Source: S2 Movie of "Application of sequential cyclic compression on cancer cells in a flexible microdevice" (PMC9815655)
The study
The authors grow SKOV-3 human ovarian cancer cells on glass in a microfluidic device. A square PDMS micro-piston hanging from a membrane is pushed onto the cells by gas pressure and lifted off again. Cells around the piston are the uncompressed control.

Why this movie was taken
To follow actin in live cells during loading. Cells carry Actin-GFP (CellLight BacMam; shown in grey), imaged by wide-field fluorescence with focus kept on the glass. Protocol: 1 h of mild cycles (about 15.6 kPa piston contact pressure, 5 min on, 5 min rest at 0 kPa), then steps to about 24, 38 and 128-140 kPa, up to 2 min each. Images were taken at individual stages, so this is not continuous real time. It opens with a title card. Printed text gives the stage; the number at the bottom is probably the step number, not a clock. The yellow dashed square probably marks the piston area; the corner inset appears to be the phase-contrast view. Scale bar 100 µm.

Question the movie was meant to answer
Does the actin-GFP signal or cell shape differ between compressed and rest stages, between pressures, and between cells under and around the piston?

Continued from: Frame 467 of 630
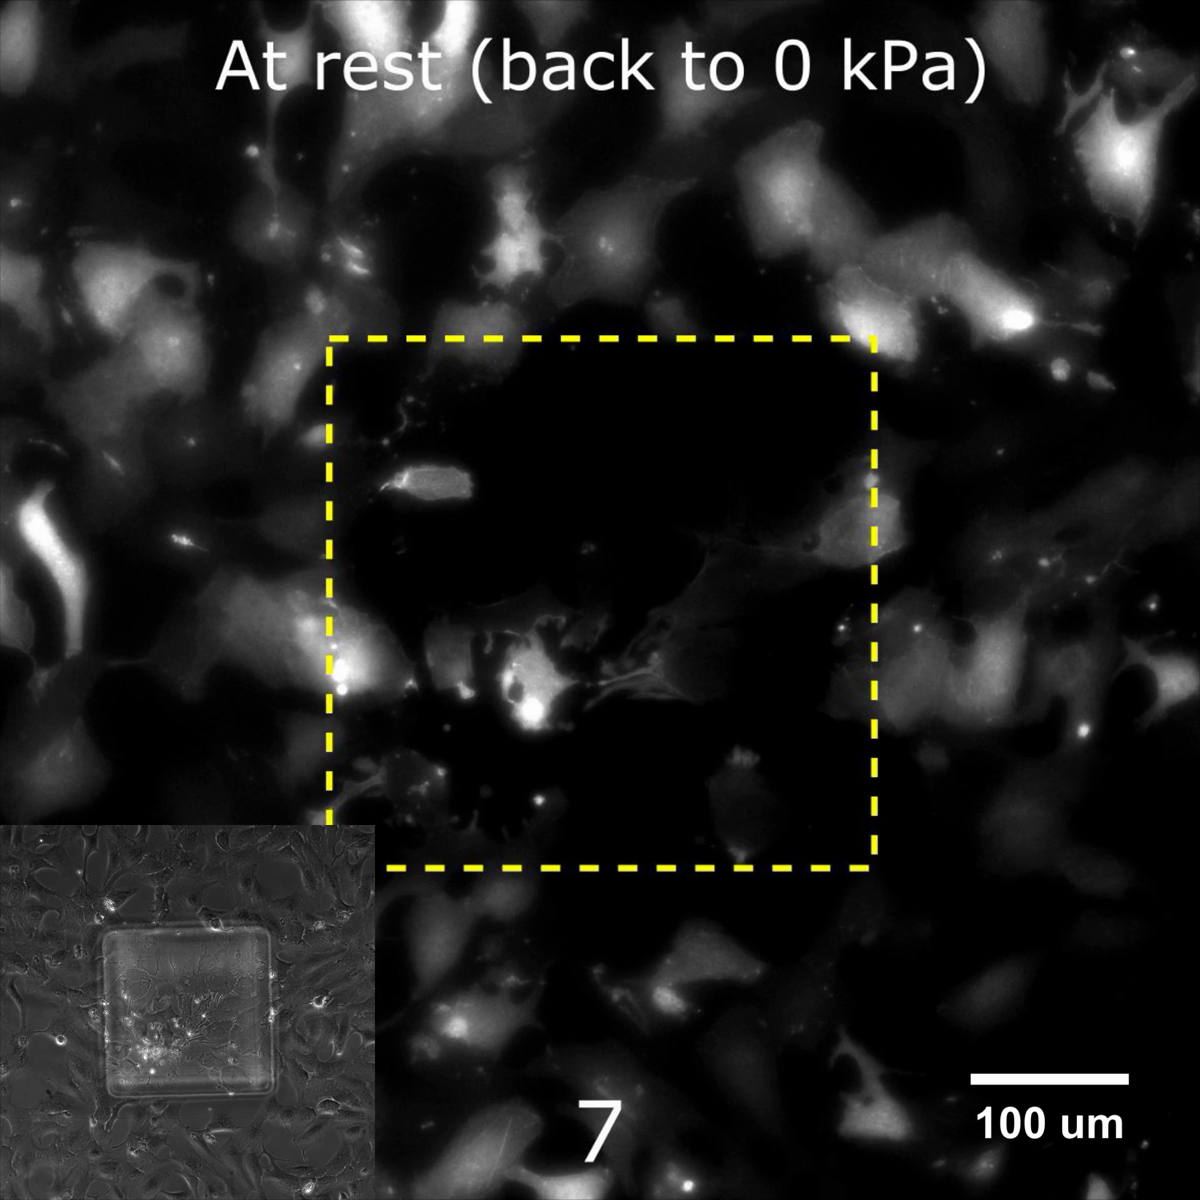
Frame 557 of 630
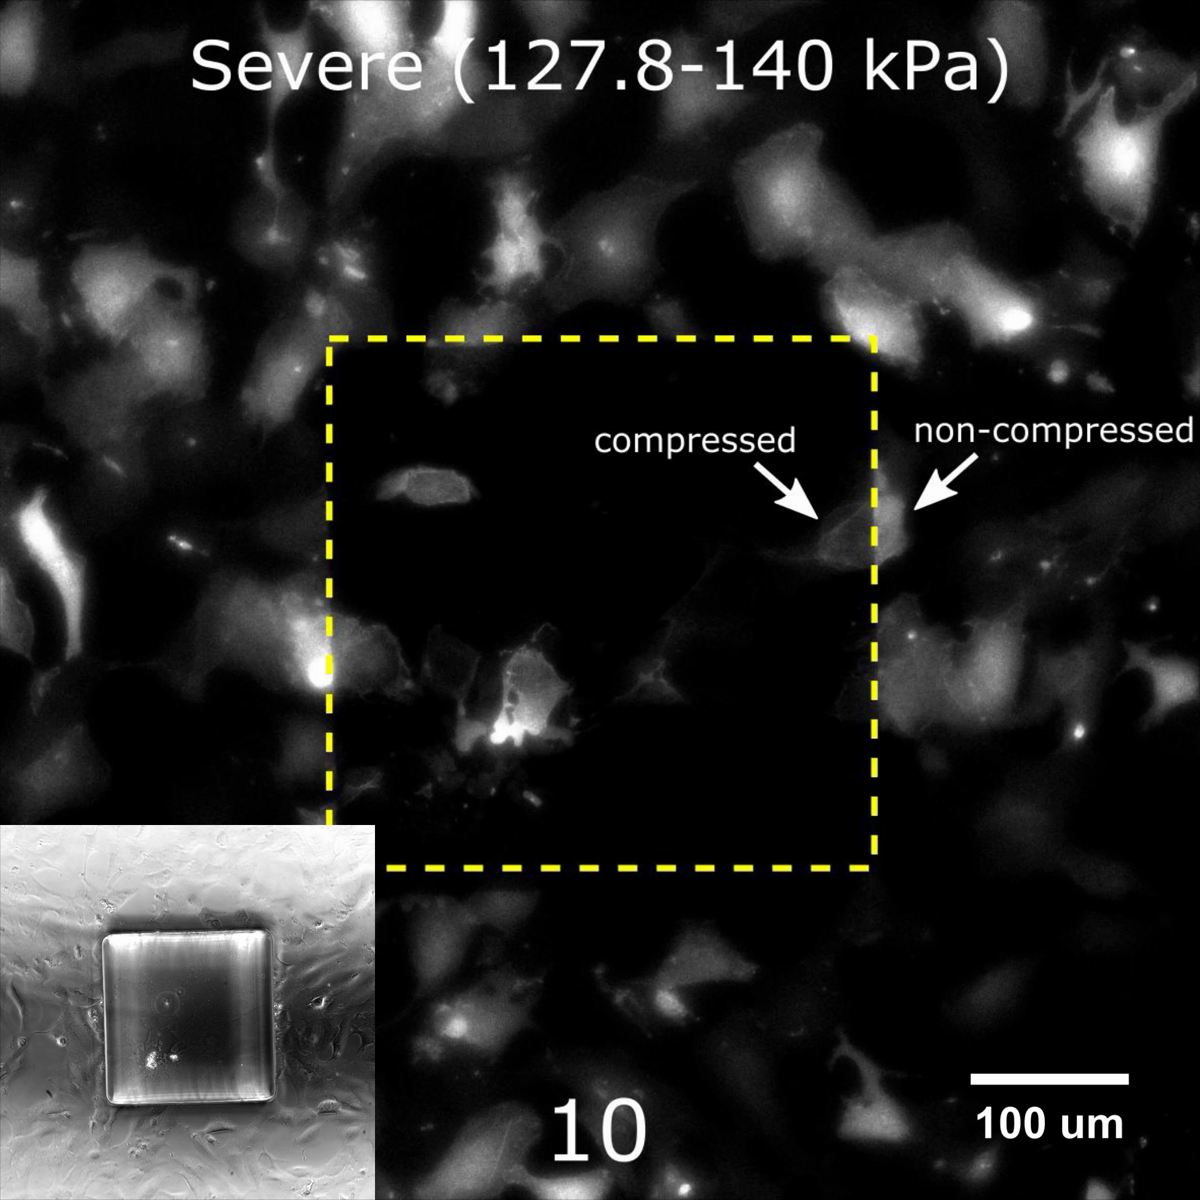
The SKOV-3 cells go through another load and rest at 37.8-41.7 kPa before the severe squeeze, and losses deepen even at the piston edge. In the left-edge lobe the intense Actin-GFP mass is pushed to the border under load, slips back beneath the piston at rest, larger than before, and now lies just outside the border. This repeated shuttling favours displaced material over new polymerisation. The right-edge cell no longer evens out: at the rest after 38 kPa its loaded part is only about 0.6 as bright as its free part, and under the severe load about 0.4, so Actin-GFP probably stays displaced or is lost from the loaded side.

The isolated oval cell, which had drawn in at the previous rest, disappears at the 38 kPa step apart from faint flecks; at rest one thin streak remains, and now nothing. Its residual actin probably detached or broke up. The branched cell's neighbour spread as a sheet at that step, frayed at rest and is now a bright triangular patch with threads within a very faint sheet; this image is noisier and faint control cells also look dimmer, so the sheet may be under-recorded.

The branched and compact cells stay bright, the branched one pushing out rounded lobes, so even this pressure does not empty every cell at once. Cells outside otherwise barely change.

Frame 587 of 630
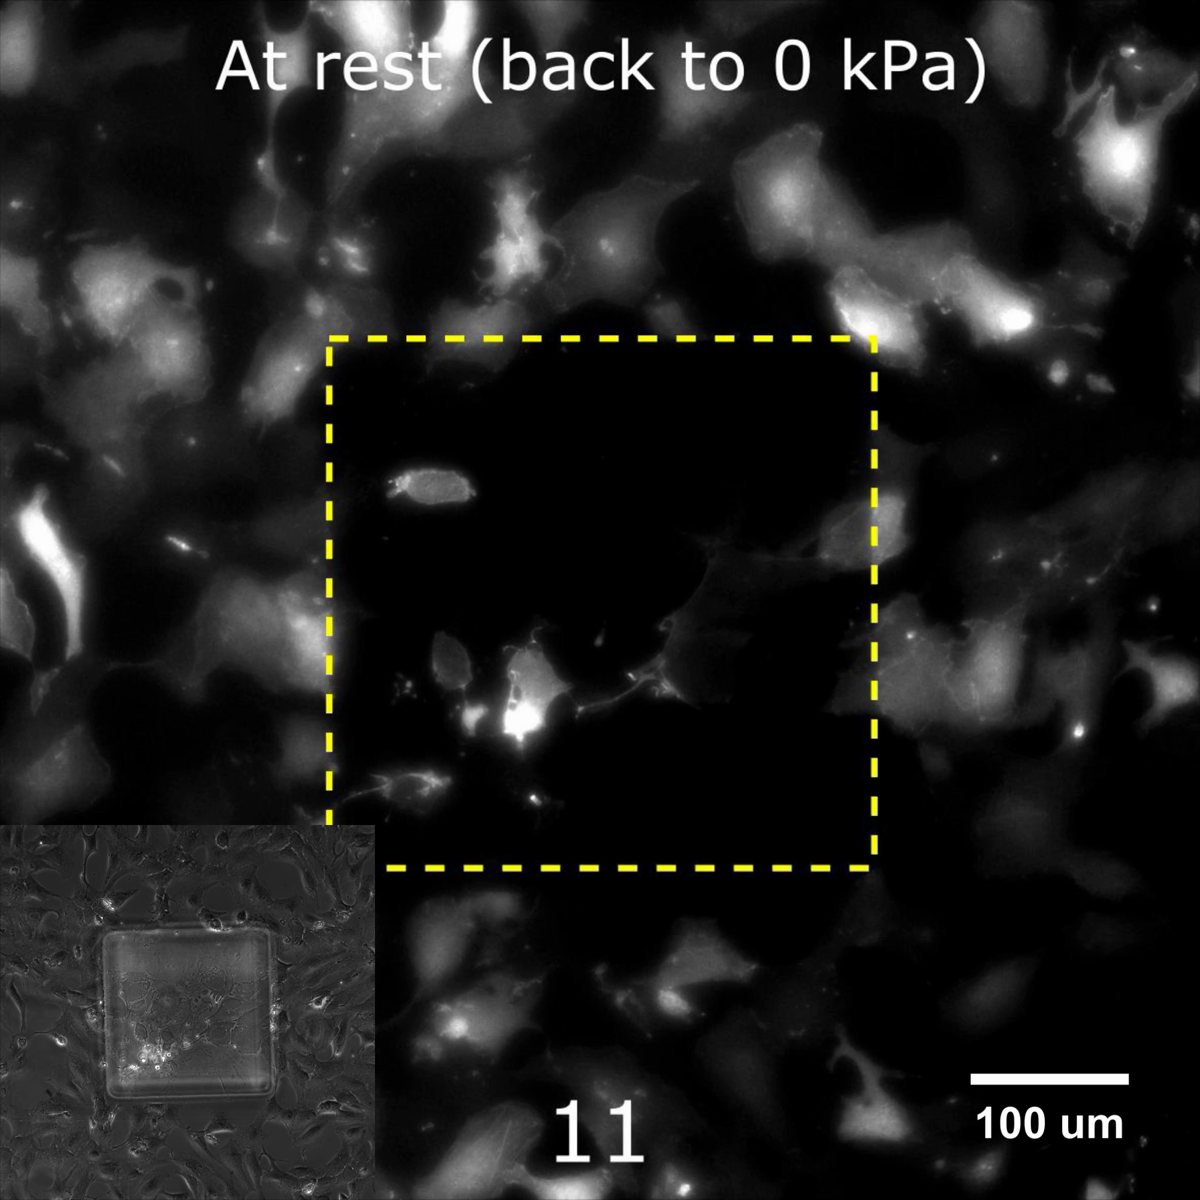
The SKOV-3 cells still recoil after the severe squeeze, but lying near the piston edge no longer guarantees recovery. At the left edge, the loaded lobe and the intense Actin-GFP mass at the border are gone, leaving small specks under the piston while the signal outside stays lit. The lobe was visible under load, so it was lost on release, probably torn off, emptied or retracted. Since a seam separated it from the outside signal before loading, the survivor may be a second cell rather than the free part of the same one, and membrane resealing need not be invoked. In the right-edge cell the loaded half recovers little and stays about half as bright as the free half, though its outline holds.

Survivors pull inward: the compact cell becomes a sharp oval with bright spots at one end, the branched cell gathers into a dense bright mass, and the speckled cell in the lower corner contracts into a bright, tapered body. The strip shrinks to a small oval joined by a thread to a separate bright body, probably its squeezed-out cytoplasm. Contraction concentrates the remaining actin, so brightness need not mean new polymerisation. The branched cell's neighbour shows a faint sheet and a process toward it.

Outlines persist in phase contrast beside bright clumps, so some dark cells remain attached, though their viability is unknown. Cells outside barely change.

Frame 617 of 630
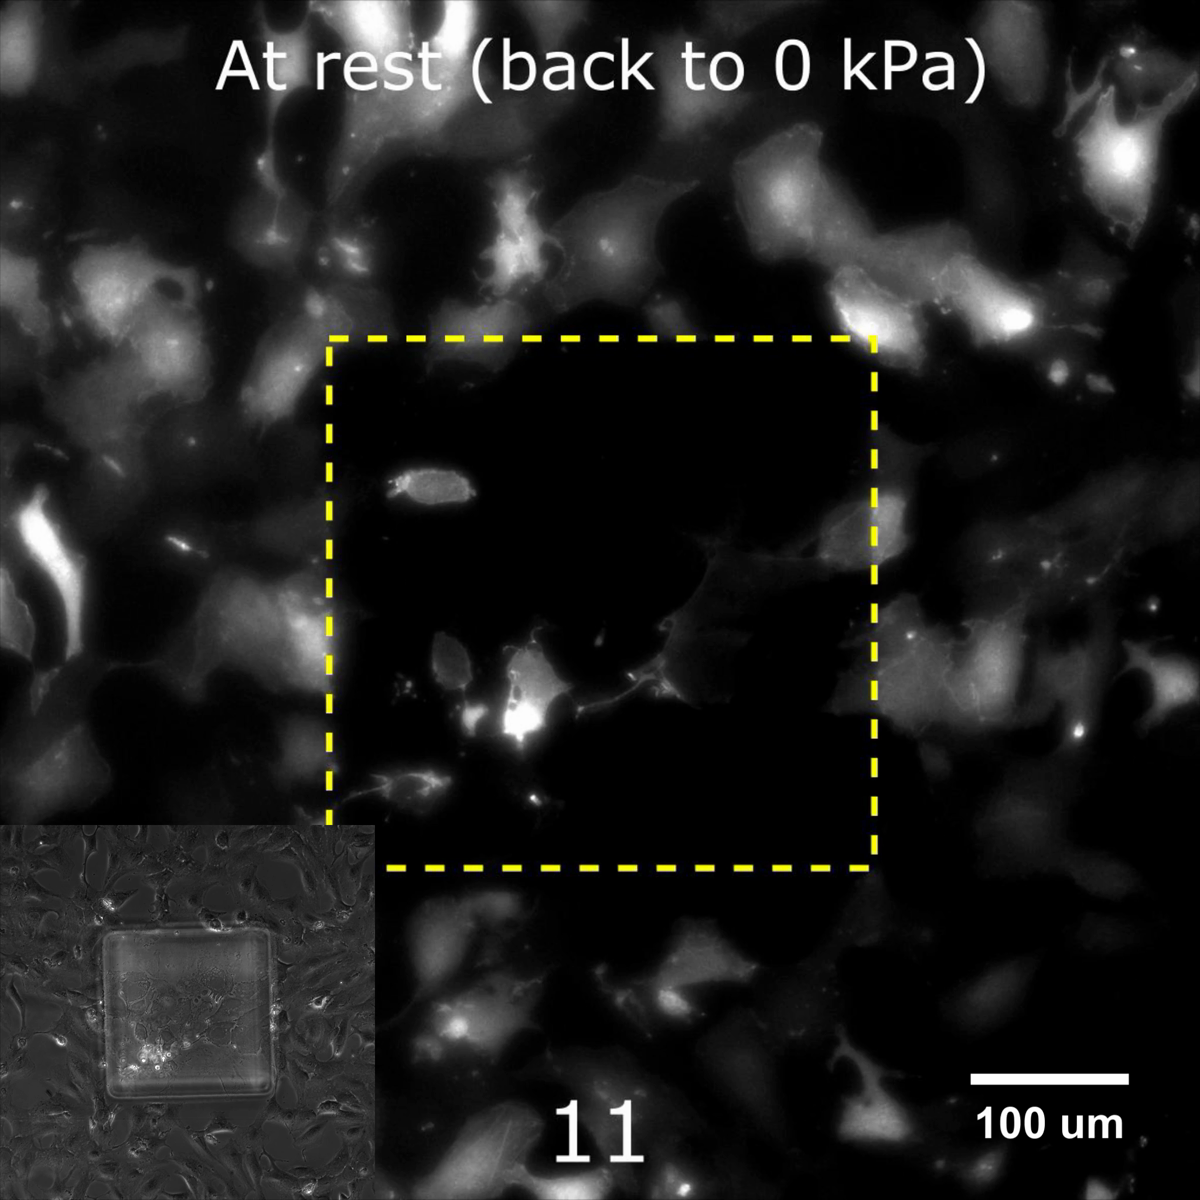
The SKOV-3 cells show no new response: this is the same rest image after the severe squeeze, held on screen. It therefore cannot show whether the survivors go on to respread, rebuild actin or die.

As the endpoint, it answers the movie's question in part. Cell shape and Actin-GFP differ clearly between load and rest, and the lasting loss is confined to the piston area, where a few contracted cells, a faint sheet and specks remain beside neighbours that still glow. The first mild squeeze was mostly a reversible flattening, though one cell lost its signal on release. Repeated and stronger loads added losses that rest did not undo, but because pressure rose along with the number of cycles, their effects cannot be separated here.

The right-edge cell records this gradually: its loaded part began brighter than its free part and ends at about half its brightness, so loss from the loaded side and displacement into the free side may both contribute.

The cause of the lasting loss stays open: a membrane-impermeant dye would test for rupture, and a filament-specific stain would show whether the dark but still outlined cells keep F-actin.

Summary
SKOV-3 cells resist squeezing with an actin cortex and basal adhesions, and cortical tension with elastic filaments probably restores their shape afterward. Before load (stage 1, frame 301) they are spread, with mostly diffuse Actin-GFP. The first mild squeeze (stage 2, frame 317) flattens them into dim, crisp-edged sheets with dark nuclei; release (frame 347) restores most cells' height, but one cell below the branched cell loses its signal. Within the hour of cycles, 5 min on and 5 min off, three more interior cells go dark (frame 377) and stay dark at rest while border cells recover (frame 407). Steps to about 24 and 38 kPa, each up to 2 min, remove the corner cell and then the isolated oval cell, and border cells recover less each time (frames 437-557). After the severe squeeze (stage 11, frames 587-617), a few contracted cells, a faint sheet and specks remain, and the left-edge lobe is gone. Outside cells mostly keep their signal. Leakage, detachment and filament breakdown could each explain the lasting loss.

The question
The movie answers it partly. Actin-GFP and shape clearly differ between load and rest (frames 317 and 347; 437 and 467) and between cells under and around the piston (frames 377 and 617). The right-edge cell is the most useful comparison but not a clean control: its free part brightens as its loaded part dims, probably through displaced cytoplasm. Its loaded-to-free brightness falls across the rests from about 1.7 before load to 1.4, 1.05, 0.8, 0.6 and 0.5. Loss grows along the sequence: the authors' graph (frame 287) falls to about 0.26 under the piston while controls stay near or above 1. Pressure cannot be separated from accumulated cycles, because both rise together, although the first losses occur at the mild pressure. Nor does wide-field Actin-GFP distinguish flattening from actin loss during load, or show why signal stays lost at rest.

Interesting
1. Border cells outlast several interior cells, but their recovery fades, and Actin-GFP builds up on the free side of the right-edge cell. A free part could accept displaced cytoplasm and limit pressure, and edge pressure may be lower; lasting displacement, leakage or both could explain the fading. The left-edge lobe may be a separate cell from the signal outside it, so it is weak evidence for resealing. Moderately sure of the pattern, from few cells; test with a pressure map, a membrane marker, a membrane-impermeant dye and calcium-free medium.

2. The branched and compact cells under the piston stay bright through every load. At the final rest the compact cell's summed signal is still about three quarters of its start. Their compact form may carry a stronger cortex, or high expression may simply keep them detectable. Low confidence in the cause; test with a stable, uniformly expressing line, and relate starting height and brightness to survival.

3. The branched cell's neighbour shows a continuous process under some loads and frayed strands at rest (frames 377, 437, 467), but the final rest again shows a process (frame 617). Recoil may leave adhesion-anchored retraction fibres, or contact may come and go. Low confidence; test with continuous confocal imaging of a membrane marker and paxillin, with and without myosin inhibition.

